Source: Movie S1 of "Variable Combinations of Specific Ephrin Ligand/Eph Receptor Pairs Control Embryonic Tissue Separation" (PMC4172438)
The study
The authors use early Xenopus gastrulae, tissue explants and dissociated cells to ask how ephrins, Eph receptors, cadherin adhesion and myosin activity act in the separation of ectoderm from mesoderm.

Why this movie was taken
It is the wild-type reference for the single-cell contact experiments; other movies change cadherin, myosin or ephrin/Eph levels. Ectoderm cells express membrane-targeted GFP (green) and mesoderm cells membrane-targeted Cherry (red). Early gastrula tissues were dissociated, and the cells mixed and plated on fibronectin-coated glass. Single panel, spinning disc confocal, 40x oil objective; each frame is a maximum projection of 3 planes 0.2 µm apart. The methods give one image every 2 to 5 min and filming for 2 h; the exact interval and length of this clip are not stated. No scale bar or clock seen in the frames supplied. The file opens with a text card; arrowheads and arrows are authors' annotations.

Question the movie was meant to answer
How do dissociated cells behave over time where they touch cells of their own tissue, and where they touch cells of the other tissue?

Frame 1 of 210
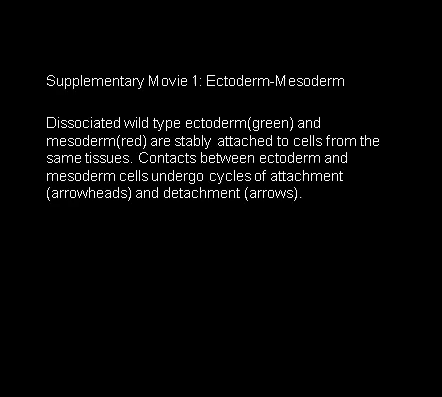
In the early Xenopus gastrula, involuting mesoderm slides along the inner face of the ectoderm, and the two tissues press together without mixing. Cells of both tissues adhere through cadherins, chiefly C-cadherin at this stage, so adhesion alone would tend to merge them. Ephrins and Eph receptors on facing membranes can signal into both cells; in many systems this activates RhoA and myosin, which contracts the cortex and pulls a contact apart. A boundary could therefore stay clean because heterotypic contacts keep forming by adhesion and then being broken by repulsion, while homotypic contacts persist.

Here that balance is reduced to single wild-type cells. Ectoderm carrying membrane GFP and mesoderm carrying membrane Cherry are mixed on fibronectin, a matrix that mesoderm in particular grips and crawls on through integrins. The membrane labels report cell identity and outline; they do not report cadherin, ephrin signalling or myosin activity.

No cells are visible yet, so their state is unknown. The opening card gives the authors' reading: stable attachment within each tissue, cycles of attachment and detachment between them. The test is whether individual ectoderm-mesoderm contacts separate and re-form while same-tissue neighbours, under identical conditions, stay joined.

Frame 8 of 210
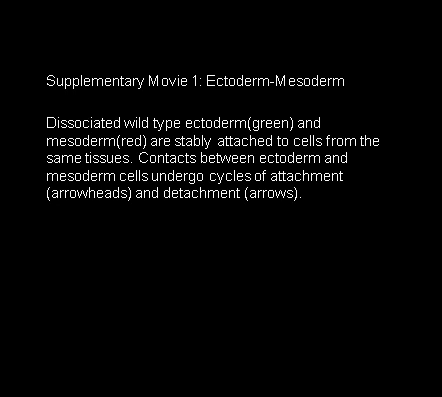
The cells have still not come into view: the opening card is unchanged, so this interval says nothing about how ectoderm or mesoderm cells behave, and it does not count as biological time in which contacts held steady. The card's claim of stable same-tissue attachment and cycling ectoderm-mesoderm contacts therefore remains to be tested.

When the cells appear, one detachment will not be enough to show repulsion, because a mesoderm cell crawling on fibronectin could simply pull itself away from a weakly adhering neighbour. Contact-triggered repulsion would be better supported if membranes first spread against each other, then retracted at that contact, and the same pair later met and parted again, while same-tissue contacts under similar pulling stayed joined.

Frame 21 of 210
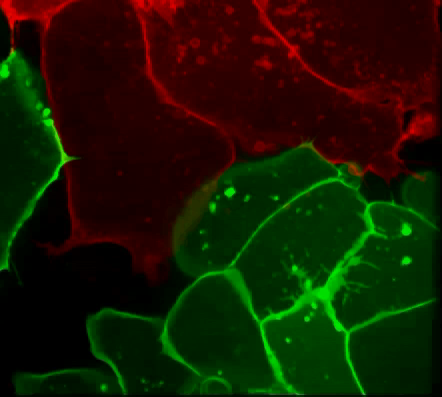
Ectoderm and mesoderm cells are already joined into same-tissue groups when they first appear, so these are small cohesive sheets meeting, not the isolated single cells I described earlier. Ectoderm cells share long, continuous borders that meet at tight corners, as cadherin adhesion would produce. Two apposed labelled membranes brighten such a border anyway, so brightness does not measure cadherin. Thin processes spread from one ectoderm junction over the neighbouring cells, so these contacts are active even where they hold.

The two tissues also touch. One ectoderm cell presses against two mesoderm cells, and a shallow zone carrying both labels suggests that a thin lamella from one lies over the other. A second ectoderm cell lines a mesoderm flank and sends a pointed protrusion onto it. Heterotypic adhesion is therefore not blocked. Open gaps beside these contacts could reflect earlier retraction or simply incomplete spreading; a single time point cannot say which.

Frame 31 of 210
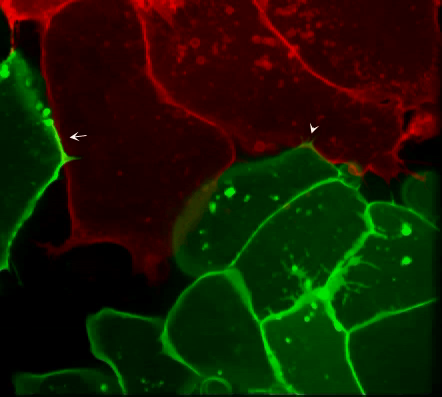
The ectoderm and mesoderm cells have not moved at all: every border, fine protrusion and even the small intracellular vesicles stay exactly where they were. Living cells imaged minutes apart would have shifted their vesicles and filopodia, so this is almost certainly one time point held while the authors' marks appear, and it is not evidence that any contact is stable.

The marks do pick out two ectoderm-mesoderm contacts to follow. At the arrow, the ectoderm cell lies flat along the mesoderm flank, ending in its pointed protrusion. The card reserves arrows for detachment, yet this contact is still closed, so the marks probably announce what happens next. At the arrowhead, the card's sign for attachment, another ectoderm cell reaches a mesoderm cell through a peaked corner bearing short spikes, with a thin gap along one side. Such a peak suggests membrane drawn out under tension at a surviving adhesion, but a cell extending forward to make new contact could look the same. Whether the corner pulls back or the contact widens will distinguish them.

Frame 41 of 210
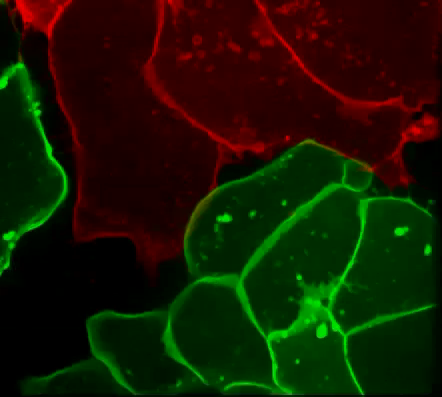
The ectoderm-mesoderm contact marked by the arrow has come apart along most of its length. The ectoderm cell has lost its pointed protrusion and now presents a smooth, rounded edge across an open gap, while a thin strand still links its far tip to mesoderm. Both membranes drew back, the mesoderm flank by at least as much, so cortical contraction in both cells could explain the split, but so could the mesoderm cell crawling away.

The arrowhead contact took the other course: its spikes are gone, yet the ectoderm corner still holds and now lies against mesoderm along a longer, straighter border. Nearby, the broad double-labelled overlap has narrowed to a thin rim as the ectoderm edge withdrew. Heterotypic contacts are therefore shrinking and growing independently.

Same-tissue borders bend, and protrusions at the ectoderm junction reorganise, but nearly all these neighbours stay joined. That contrast favours selective separation, though one detachment does not establish repulsion; re-contact at the arrow site is still to be seen.

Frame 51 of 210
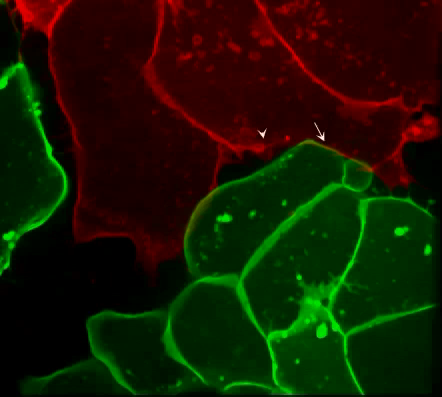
The ectoderm and mesoderm cells did not change: borders, vesicles and fine protrusions all hold their positions, so this is again one time point paused for annotation, and it adds no evidence that any contact is stable.

The new marks point to two states along the edge shared by one ectoderm cell and mesoderm. At the arrow, the ectoderm cell's peak lies flush against mesoderm and the two membrane labels coincide, as expected of a contact held by adhesion. At the arrowhead, a short way along, the mesoderm margin is ragged and faces a gap opposite the smooth ectoderm edge. Attachment and separation thus coexist along one cell's edge, which suggests local control at the membrane rather than a whole cell moving off, although incomplete spreading could also leave such a gap.

The card uses arrows for detachment and arrowheads for attachment, the reverse of what these two sites show now. The marks therefore probably announce what comes next, as at the first pause, where the arrowed contact then opened and the arrowhead contact widened. On that reading, the flush border should open and the gap should close.

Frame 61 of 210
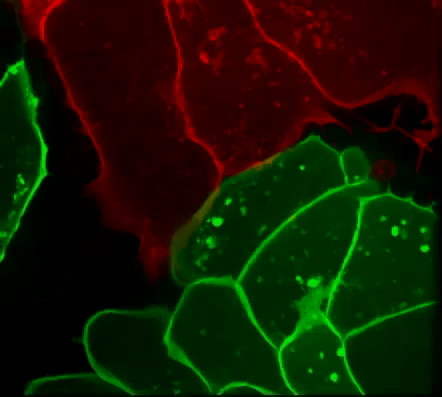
The ectoderm and mesoderm cells have swapped attachment states along their shared edge. The flush border at the ectoderm peak has opened: the mesoderm margin has drawn back and left thin, branched strands across the gap, probably retraction fibres still anchored to fibronectin or to neighbouring membrane. A short way along, the same mesoderm cell has closed the earlier gap and now lies against the ectoderm flank with both labels coinciding, while the next mesoderm cell overlaps that flank more broadly. The first pair to separate remains apart, with a wider gap.

This contact, extended earlier and now lost, gives the first attach-then-detach sequence here. Local cortical contraction triggered by ephrin–Eph signalling could produce it, but a mesoderm cell sliding along the ectoderm would also gain contact on one side and lose it on the other. The borders within each tissue were remodelled too, the mesoderm one straightening markedly, yet none opened. Cadherin adhesion therefore appears to withstand movement there, whereas heterotypic contacts turn over.

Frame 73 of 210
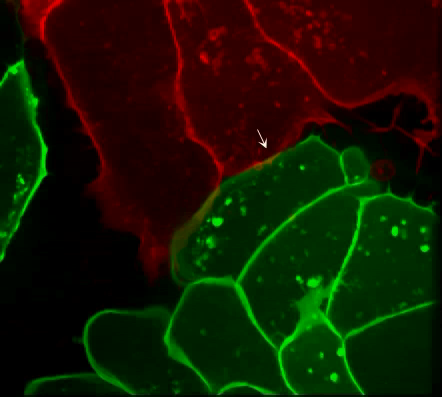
The ectoderm and mesoderm cells did not change: the retraction strands, the vesicles and every border hold their positions, so this is the same time point paused for annotation and says nothing about how long the contacts last.

The new arrow marks the stretch where the middle mesoderm cell lies flush against the ectoderm flank and the two membrane labels coincide. It is the same place that carried an arrowhead, the sign for attachment, at the previous pause, when it was still a gap. So this contact has newly formed, and losing contact at the ectoderm peak did not stop mesoderm from adhering, or at least closing up, beside it. Coinciding labels show only that the membranes are close, however, not that they are bonded. An arrow stands for detachment, so the authors probably point out the contact that will break. The test is whether this stretch opens again while the same-tissue borders beside it hold.

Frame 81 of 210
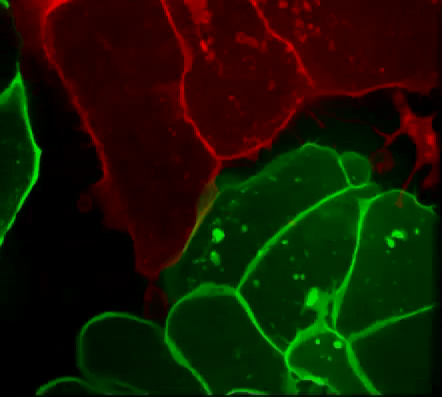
The middle mesoderm cell has let go of the ectoderm flank, completing a cycle of gap, contact and gap at about the same stretch. Its margin, flush at the last arrow, has drawn back into a rounded edge with short spikes, while the ectoderm flank moved much less. This weakens the sliding explanation, because that cell lost contact along nearly its whole front without an equivalent gain beside it. Local contraction of the mesoderm cortex, probably triggered by ephrin–Eph signalling, fits better, although the cell withdrawing by its own traction remains possible.

The ectoderm cell stays active: a faint, thin lamella reaches back toward the junction between the middle and left mesoderm cells, and the left one still overlaps it along a narrower strip. Farther along, a branched mesoderm body, perhaps part of another cell, has placed a flared process over a different ectoderm cell, so new heterotypic contact is forming as another is lost. The mesoderm–mesoderm and ectoderm–ectoderm borders bend but stay joined.

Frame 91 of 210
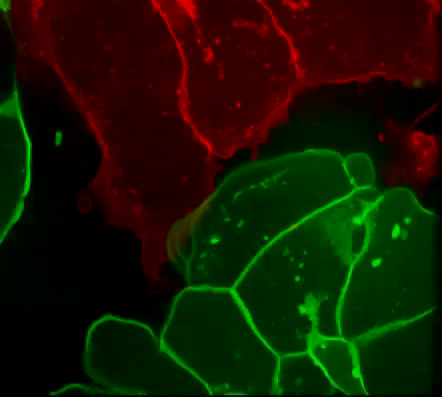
The ectoderm and mesoderm cells remodel their contacts at several places along one front at once. The ectoderm flank has pushed a rounded, layered lamella farther along the left mesoderm cell while its overlap nearer the mesoderm junction thinned, so this contact shifted more than it grew. The middle mesoderm cell stays largely separate, with a rounded tip and a short spike reaching the ectoderm edge, which has relaxed from a peak into a smooth dome. The branched mesoderm body has withdrawn the process it laid over ectoderm, so that overlap lasted about one imaging step. It has not left, however: it now sends a broad, thin sheet up to the ectoderm margin, where a faint rim carries both labels. Contact repulsion could have removed the process, but the body evidently keeps spreading toward ectoderm.

Ectoderm–ectoderm borders have mostly straightened and now meet at sharper corners, as expected if adhesion and cortical tension tighten the sheet. One border has a small dark slit beside a new fan-shaped lamella, probably a local opening, though it remains joined on either side. Same-tissue contacts are therefore persistent rather than perfectly sealed.

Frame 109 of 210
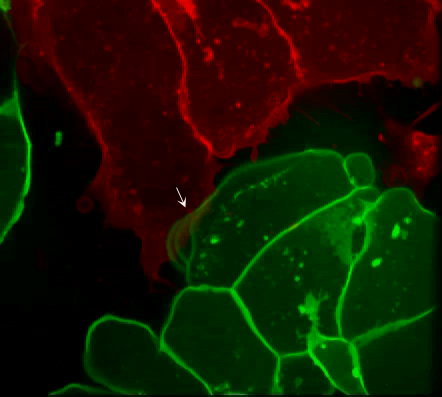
The ectoderm and mesoderm cells did not change: borders, vesicles and the layered lamella all hold their positions, so this is the same time point paused for annotation, and the overlap has not been shown to last.

The new arrow marks where that ectoderm lamella and the left mesoderm cell share membrane signal. Arrows stand for detachment, and the earlier ones marked contacts that opened at the next step, so this overlap is probably the next the authors saw break. For now, the ectoderm cell keeps a broad contact with one mesoderm cell while its border with the middle one, joined earlier, is largely open. Separation therefore seems to be decided contact by contact, not by the ectoderm cell becoming non-adhesive as a whole. The lamella may be adhering through cadherins or simply lying over its neighbour, which the membrane labels cannot tell apart.

Faint straight mesoderm strands can be made out in the gap in front of the retracted margin. They are probably retraction fibres left from the earlier withdrawal, and image compression had hidden them, so they are not new growth. The next test is whether the marked overlap also retracts.

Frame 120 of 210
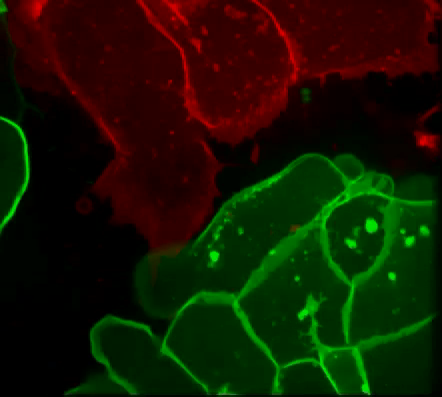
The ectoderm and left mesoderm cells have moved their contact rather than ended it. The layered overlap at the last arrow has gone, leaving a straighter ectoderm flank with the mesoderm edge almost against it. The ectoderm cell now sends a broad, faint lamella around and across the mesoderm tip, so repulsion, if active here, has not stopped protrusion.

The middle mesoderm cell has withdrawn farther, widening its gap and leaving a small membrane scrap behind, yet its margin is fringed and spread, so it may be pulling away by traction as well as by cortical contraction. At the far left, another ectoderm cell has rounded back from mesoderm.

The mesoderm–mesoderm border has opened at its exposed end but holds behind it. Within ectoderm, the slit is no longer visible and a new border encloses a rounded domain, perhaps from division or one cell overlapping another. These changes occurred in a single step and the image then holds still, so how long the new contact lasts is unknown.

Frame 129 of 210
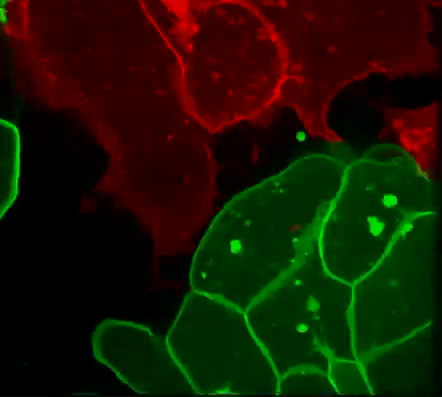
The ectoderm and mesoderm cells have broken contact at one place and made it at another. The ectoderm cell has withdrawn the broad lamella it had wrapped around the left mesoderm tip and pulled up into a smooth dome, leaving a narrow gap along most of that flank. This time ectoderm did most of the retracting, so separation is not simply mesoderm crawling away; contact-triggered cortical contraction fits, though a lamella can also collapse spontaneously.

Meanwhile the right mesoderm cell has sent a tapered process down to a faint ectoderm lamella. The branched mesoderm body has enlarged and touches ectoderm again, with both labels coinciding at a small spot, so an area that had cleared is being re-contacted.

The middle mesoderm cell has lost its fringe and rounded up, yet still borders both mesoderm neighbours. In ectoderm, the enclosed domain has carried its two large vesicles to the free edge while staying joined, so it looks like a distinct cell rather than a passing overlap.

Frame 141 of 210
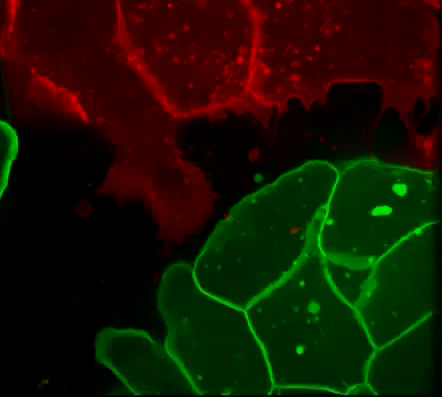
The ectoderm and mesoderm cells have largely separated, in two steps. In the first, the right mesoderm cell pulled back the tapered process it had sent to ectoderm, and the branched mesoderm body shrank to a small remnant at the ectoderm edge. Ectoderm meanwhile swelled into rounded lobes, so it was still protruding as mesoderm withdrew. In the second, those lobes collapsed into a taut, smooth edge, while the mesoderm margin was left notched with thin strands crossing the gap, probably retraction fibres. At the far right, faint mesoderm membrane still approaches ectoderm, perhaps touching it.

Both sides can therefore retract, consistent with ephrin–Eph signalling into both cells, though traction on fibronectin could also draw mesoderm away. The left mesoderm cell has thinned to a neck behind a spread foot, suggesting such pulling.

Within the tissues, the middle mesoderm cell has flattened from round to angular against its neighbours. Ectoderm neighbours slid over one another, and in the second step a broad, sloping border cut a small triangular profile out of the lower tip of the vesicle-bearing cell. A cell wedging in from another plane seems likelier than division, since nothing rounded up first, but no nuclei are labelled. All stayed joined: motile, but cohesive.

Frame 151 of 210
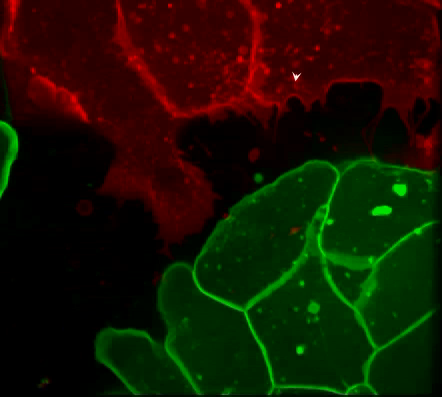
The ectoderm and mesoderm cells did not change: borders, vesicles and the notched mesoderm margin all hold their positions, so this is the same time point paused for annotation and says nothing about how long the separation lasts.

The new arrowhead sits over the retracted edge of the right mesoderm cell. Arrowheads stand for attachment, so the authors probably point to the margin that will next reach ectoderm, although it now faces a gap. That edge is scalloped, with smooth arches hung between strands. A contractile margin would take this shape if most of it pulled back while a few points stayed anchored.

One forked strand, clearer now only because compression has eased, runs from mesoderm down to the ectoderm edge. It probably marks a last adhesion, to ectoderm or to fibronectin beside it, so detachment here is nearly but not fully complete. Such tethers suggest that adhesion had formed and then been overcome, whether by ephrin–Eph-driven contraction or by mesoderm traction. Neighbours within each tissue remain joined behind this front.

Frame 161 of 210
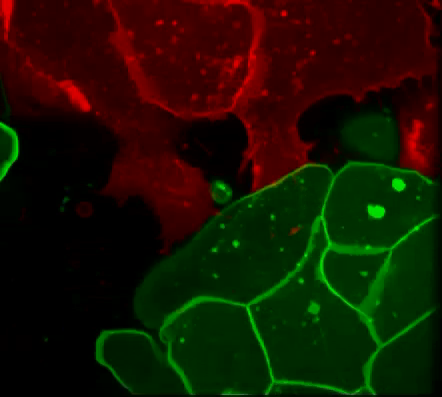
The ectoderm and mesoderm cells have re-formed contact where they had just separated. The right mesoderm cell has sent a broad sheet across the gap to the ectoderm peak, and the two membrane labels coincide along that edge. Its neighbouring margin has stayed back or withdrawn farther, leaving a smooth concave arch, and the forked tether is gone. One mesoderm cell is thus advancing and retracting at different places, so the earlier detachment was not lasting loss of adhesiveness. Local Rac-driven protrusion beside RhoA-driven contraction would give this pattern, though neither is reported here.

The ectoderm responds unevenly: the peak cell has flattened toward the left mesoderm foot, nearly or just touching it, and spread a faint lamella along the free front of its ectoderm neighbour, lengthening their shared border. A dim, rounded ectoderm-labelled body has appeared in the remaining gap, probably a lobe or bleb, its connection unclear. Borders within each tissue remain joined.

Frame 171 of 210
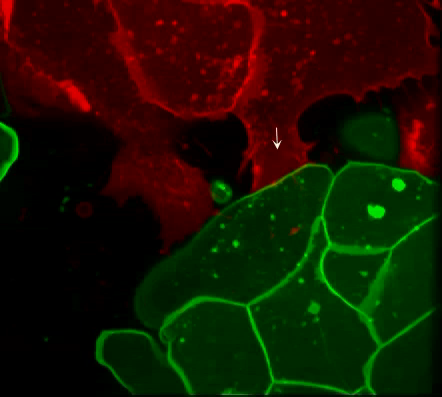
The ectoderm and mesoderm cells did not change: borders, vesicles and protrusions all hold their positions, so this is the same time point paused for annotation, and the new contact has not been shown to last.

The new arrow marks the right mesoderm cell's sheet where it meets the ectoderm peak. Arrows stand for detachment, so the authors probably mark this as the next contact to break. This front has now gone from contact to gap and back to contact, so whatever separates the cells does not abolish their ability to adhere. Smooth gaps still flank the sheet, which keeps the re-attachment local.

A small Cherry-labelled fragment lies within the ectoderm cell's outline, behind the contact, and a ring of ectoderm membrane sits beside the left mesoderm foot. In other systems, cells separate by engulfing ephrin–Eph complexes together with pieces of the partner's membrane (PMC6781437). The fragment is not evidence of that here: it was at the same spot well before this contact formed and stayed there while the cell changed shape, so material beneath the cell, stuck to the glass, is likelier.

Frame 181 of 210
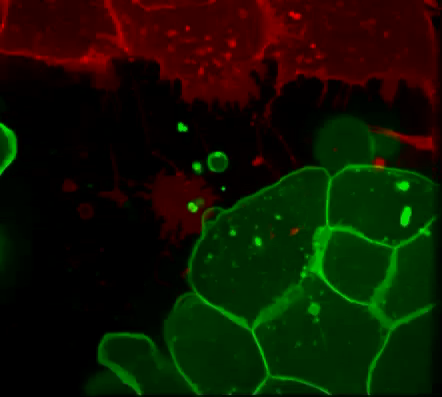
The ectoderm and mesoderm cells have lost the contact they had just re-formed, so this front has now attached and separated again. The right mesoderm cell withdrew its sheet from the ectoderm peak, and the left one pulled back so far that its spread foot stays behind as a ragged island linked by faint strands, probably torn off where it gripped fibronectin or ectoderm. Mesoderm also retreated where it faced open glass, and the area it covers in view fell by about half in this one step, so traction or general retraction contributed; contact-triggered contraction cannot explain it all.

The ectoderm peak cell withdrew its broad lamella too and rounded up, with a small bleb that overlaps the edge of the island. It overlaps its ectoderm neighbours along broadened borders but remains joined, and mesoderm neighbours also hold behind their fringed margin.

The Cherry-labelled fragment again stayed put while nearby ectoderm vesicles shifted, as expected of material stuck to the glass beneath the cell rather than taken up by it.

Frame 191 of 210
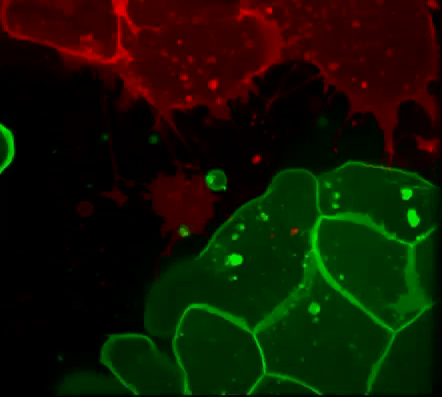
The right mesoderm cell is reaching back toward ectoderm while the rest of the mesoderm front stays apart. It has drawn a tapered process down to the free edge of the ectoderm cell beside the peak, where the tip touches or nearly touches, with smooth arches on either side. A deep cleft has opened between the exposed ends of the middle and right mesoderm cells, crossed by thin strands, but they remain joined behind it. The middle cell has narrowed from a broad fringe, and the left margin has smoothed, so mesoderm is probably alternating between spreading and contraction.

The ectoderm peak cell has drawn away beside the mesoderm island. It has put out a small lobe toward the mesoderm front and a broad faint lamella past its ectoderm neighbour into open space, so its protrusions show no clear bias away from mesoderm. Within ectoderm, the profile that began as a small triangle has grown to the size of its neighbours while the vesicle-bearing cell gave way toward the free edge, yet all borders hold: cells change places without the sheet opening.

The island and the Cherry-labelled fragment have not moved as the cells rearranged, strengthening the view that both are stuck to the substrate.

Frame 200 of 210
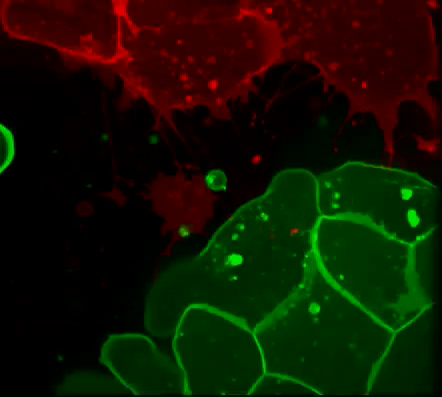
The ectoderm and mesoderm cells did not change: the tapered process, the strands in the cleft, the vesicles and every border hold their positions. This is again almost certainly one time point held on screen, so the right mesoderm cell's new contact has not been shown to last.

The held view does refine that contact. Both membrane labels coincide for a short stretch where the process meets the ectoderm edge, so the tip is probably touching rather than just short of it, although overlap without adhesion would look the same. Faint GFP signal also lies in the gap ahead of the ectoderm edge. It may be a very thin lamella or membrane slightly out of focus, so the gap may not be empty of ectoderm.

The front therefore stands at an early re-contact after its latest separation, with neighbours within each tissue still joined. Whether this contact widens or retracts remains open.

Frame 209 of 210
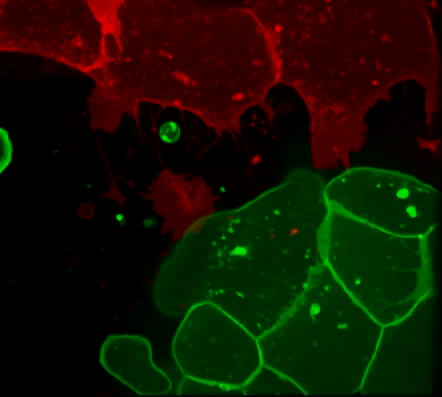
The right mesoderm cell has moved its contact with ectoderm rather than simply widened it. The tapered process has gone from where its tip met the ectoderm cell beside the peak, leaving that stretch of edge free, and a broad sheet now comes down nearer the peak. One spike at its front carries both labels where it meets the ectoderm neighbour, while the rest stops just short. Smooth arches on both sides keep the approach local. The ectoderm peak cell has flattened its lobe into a faint lamella and now overlaps the mesoderm island, so it can spread over mesoderm membrane that has no visible cell body to pull back.

The cleft between the middle and right mesoderm cells has largely closed into a continuous border, while a small hole has opened at the left mesoderm junction. One ectoderm cell at the sheet's edge, whose notch with its neighbour had been deepening over earlier images, now stands apart in view, so same-tissue contacts are not flawless.

Overall, ectoderm–mesoderm contacts repeatedly formed and broke, while most same-tissue borders remodelled or resealed. That fits adhesion countered by contact-triggered contraction, but Eph signalling and myosin were not measured here.

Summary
Ectoderm and mesoderm cells can adhere, but their contacts are unstable; each tissue's cells mostly stay joined while moving. The clip holds only thirteen distinct images of the cells, each shown for 10 or 20 frames. At 2–5 min per image that is about 24–60 min if none were skipped, so time is given by frame number. Both tissues began in small cohesive groups that touched (21). One heterotypic contact opened by 41. The ectoderm peak lost its mesoderm contact by 61 as the flank beside it gained one, which was lost by 81. Overlap with the left mesoderm cell shifted along the flank (91), then retracted (120–129). After brief touches (129) the front had largely separated by 141, re-formed by 161, detached by 181, and was being approached again at 191–209, at a different spot each time. Both tissues retracted. Known ephrin–Eph-driven contraction could explain this, but mesoderm traction probably contributed.

The card assigns arrowheads to attachment and arrows to detachment. The marks fit if they announce what comes next: arrowed contacts opened, while arrowhead sites widened or closed.

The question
Ectoderm and mesoderm cells repeatedly attached and separated at their shared front, while most same-tissue borders bent, shifted and stayed joined. The movie answers the behavioural question clearly for this one group, but only partly in general. The best evidence is the flank (51 gap, 61 contact, 81 gap) and the peak (51 contact, 61 gap, 161 contact, 181 separation). Same-tissue stability was not absolute: an ectoderm slit appeared and disappeared (91–120), a mesoderm cleft opened and largely closed (191–209), and one edge ectoderm cell gradually came apart from its neighbour (209). The movie does not show whether ephrin–Eph signalling, myosin or traction caused separation. Elsewhere, tissue explants showed the same cycles, and detachment there required ephrinB/EphB signalling, with RhoA and Rac active (PMC3046958). In the companion blebbistatin movie, an ectoderm–mesoderm contact formed and was kept, which favours contractility, though it is one example and blebbistatin also weakens traction.

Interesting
First, the left mesoderm cell left its spread foot behind as an island (181), which ectoderm overlapped by 209. The foot's attachment probably outlasted the cell's pulling force, and ectoderm may tolerate membrane that cannot retract. I am confident of the island, less of tolerance. In the same step mesoderm lost about half its visible area, including at open edges, so not all retraction was contact-triggered. Traction-force imaging, integrin blockade and passive mesoderm membrane patches would test this.

Second, one mesoderm cell advanced and retracted at different places along its front (161, 209). Contraction and protrusion may therefore be controlled locally, within one cell edge. The pattern is clear, the mechanism a guess. RhoA and Rac biosensors, with local optogenetic activation, would test it.

Third, ectoderm neighbours rearranged without most of the sheet falling apart: a small triangular profile appeared between cells (141) and had grown as large as its neighbours by 191–209. It could be a cell rising into the imaged plane, spreading or a division product; I am moderately sure of the rearrangement, unsure of its origin. Deeper stacks with nuclear labels and tagged C-cadherin would show its origin and whether junctions persist.

